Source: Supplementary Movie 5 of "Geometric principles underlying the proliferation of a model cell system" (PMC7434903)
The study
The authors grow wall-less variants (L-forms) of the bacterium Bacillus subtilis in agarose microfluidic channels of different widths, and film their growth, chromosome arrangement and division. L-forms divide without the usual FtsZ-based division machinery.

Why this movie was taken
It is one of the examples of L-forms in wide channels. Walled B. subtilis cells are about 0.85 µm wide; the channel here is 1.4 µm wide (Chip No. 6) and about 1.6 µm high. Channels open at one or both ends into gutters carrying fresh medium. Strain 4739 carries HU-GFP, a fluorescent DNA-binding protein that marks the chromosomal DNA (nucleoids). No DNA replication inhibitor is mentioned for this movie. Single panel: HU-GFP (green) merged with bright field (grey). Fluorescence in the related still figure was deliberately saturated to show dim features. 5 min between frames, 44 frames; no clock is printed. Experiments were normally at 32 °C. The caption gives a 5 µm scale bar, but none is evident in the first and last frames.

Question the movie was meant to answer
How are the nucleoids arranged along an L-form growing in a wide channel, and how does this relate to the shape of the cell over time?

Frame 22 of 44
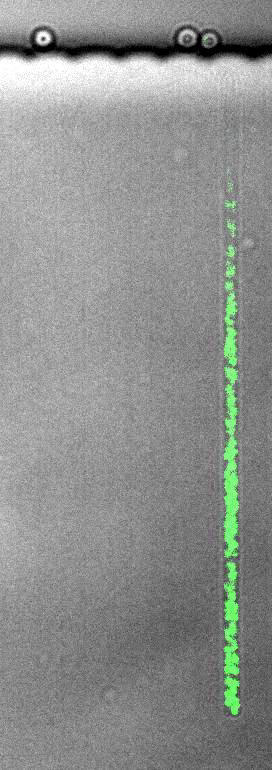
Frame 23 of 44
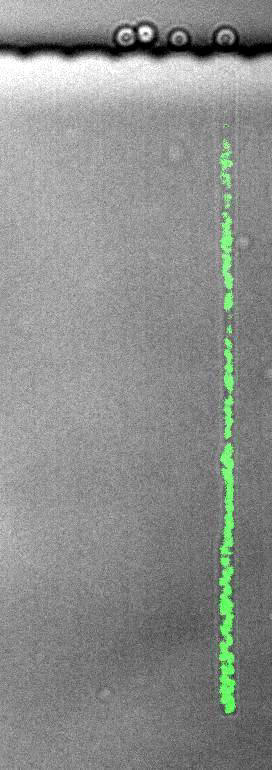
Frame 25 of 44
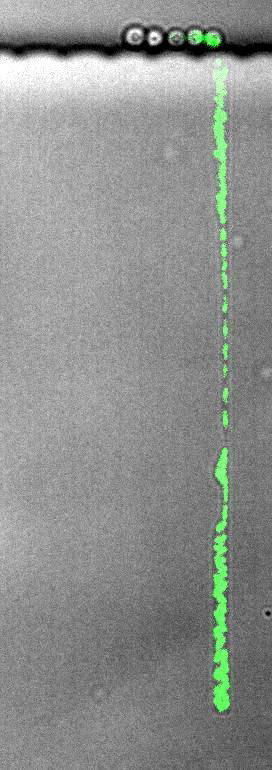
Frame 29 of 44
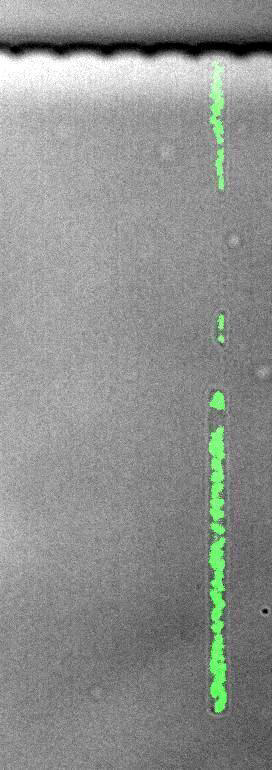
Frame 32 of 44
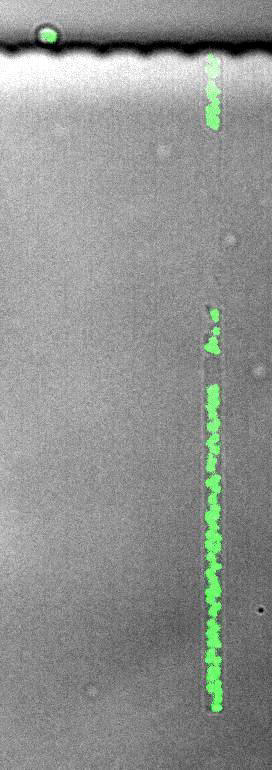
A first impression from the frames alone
The exported part may act as a sea anchor that tows the cell into a thin tube and divides it. Seen: thinning starts only after material has collected outside. In the first cycle a row of bodies sits at the mouth while the tube forms; by frame 28 it has been displaced into a distant cluster and the tube has broken, after which the rear cell is broad again. In the second cycle the outlet cluster largely disperses between frames 42 and 44 as the cell narrows. Both episodes coincide with a sideways shift of the agarose. Between them one gutter body drifts slowly and steadily, so the later dispersal looks like a surge. Known: L-form division in other work depends on excess surface area relative to volume, and halving a tube's width doubles that ratio. Inference: drag on exported membrane may supply the shape change that growth alone did not produce in the channel. Whether flow, agarose movement or outflow is the cause cannot be separated here.

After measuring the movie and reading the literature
A jolt, not steady towing, may time thinning
In one wall-less bacterium filling a small channel, both sudden thinnings (2 of 2) happened while the whole image slid sideways, whereas material pushed outside had, in the second case, been there for about 25 minutes without narrowing the inner cell; the cause is untested.

What cannot be tested comes first. Flow was not recorded, nothing in view is known to be fixed to the glass, and frames are 5 min apart. The cause of thinning is therefore untested, and everything below concerns one cell with two thinning episodes and one observed break.

The cell is a wall-less B. subtilis in a 1.4 µm channel with a closed inner end. It grows to the mouth and round bodies lie outside from frame 21. Between frames 22 and 25 the DNA envelope in mid-channel falls from about 11 to 6 px, with thinning deep into the channel; bright field shows a real thin tube. The tube beads, breaks by 27-28, the inner cell refills the channel, and the outer piece shortens towards the mouth.

Steady towing predicts thinning whenever much material hangs outside. In the second episode, clusters are outside in 6 of 6 frames 38-43, yet at y 320-560 the envelope holds at 12.0-13.8 px, then drops to 9.0 in interval 43-44. In that interval the outlet cluster more than halves and the pattern jumps 11.4 px left. The first episode falls in the three intervals with the next largest shifts. The shift is equal from gutter to closed end: pad or stage movement, not visible distortion.

Several measurements weaken even this link. The correlation of -0.59 drops to -0.36 without the last interval; part of the cell widened during 24-25, and the middle widened during the 1.65 px shift of 26-27. Near the mouth the DNA envelope was already narrowing in 40-43, though DNA is sparse there. In the first episode most narrowing came before the row of bodies was displaced.

A tow is not required for division in general: in 3 of 3 wide-channel movies opened (3, 7, 8) the cell divides with nothing outside. Those show local necks in wider channels, so they do not exclude a pull here. In Movie 4 one narrow-channel cell bulges out with no obvious thinning.

I favour, weakly (about 0.4), a short outside disturbance, with break-up by the known surface-excess route; surge drag on the exported part is about 0.18, intrinsic constriction about 0.3. Supp. Fig. 3b prints these frames and describes persistent constrictions. The paper notes flow past the mouths and loss of bubbled material, but I found no link to thinning. The nearest other paper opened reports better reproduction of wall-less cells on a shaker. What is new is a coincidence worth testing with stepped flow, fast imaging and a glass-fixed marker.

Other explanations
(1) Intrinsic constriction from excess membrane, about 0.3. For: 3 of 3 wide-channel movies divide with nothing outside; possible slow narrowing at the mouth in 40-43; paper's model. Against: those are local necks over many frames in 1.8-2.0 µm channels; here about 200 px thins in 10-15 min, and the second episode in one interval.
(2) Steady drag on exported bodies (first reader's tow), about 0.1. For: bodies lie downstream; free bodies moved about 65-70 px per frame in 22-24 while the row stalled in 25-26, as if tethered (by eye). Against: frames 38-43 without inner thinning; most narrowing came before the row was displaced.
(3) Pressure-driven emptying once the tip leaves confinement, about 0.12. For: needs no flow, starts after exit. Against: frames 38-43; Movie 4 by eye.
(4) Pad squeezing the channel: a sub-case of external disturbance, small. The right wall line keeps its offset, but the left line is not visible beside the tube and height is unseen, so not excluded.
(5) Display artefact, about 0.03: DNA signal is saturated, but bright field also narrows.
(6) None of these, about 0.05.

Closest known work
Nearest opened: PMC7434903 (source, passages): same cell and tube; attributes division to surface excess and channel width; no towing, no shift. PMC10963365 (opened, passages): wall-less Gram-positive protocells reproduced more efficiently on an orbital shaker, predominantly by budding or fission; same in that outside motion aids reproduction, differs in being bulk culture with no channel, anchor or tube. PMC4244569 (opened, passages): L-form blebbing, tubulation and scission from excess membrane; same shape route, no external pull. Not opened, abstracts only: PMC3667798 (von Willebrand factor and shear in platelet production), PMC10032539 (membrane nanotubules attaching T. cruzi under flow). Left as new: only the coincidence, in one channel-held L-form, of two sudden thinnings with image shifts, and the untested idea that an outside pull caused them.

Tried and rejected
DNA displacement by strip correlation: ambiguous in the front, so no towing speed claimed. Automatic gutter-body detection failed on the scalloped edge; positions by eye. Edge registration jumped one scallop from frame 26; background registration used. No change of shift with depth. A dark speck shifts left with the pattern in 43-44, so it is no fixed reference. Wall lines inconclusive. First script for displacement printed nothing. Bead counts as a volume budget: too few frames and bodies lost between frames; not used.

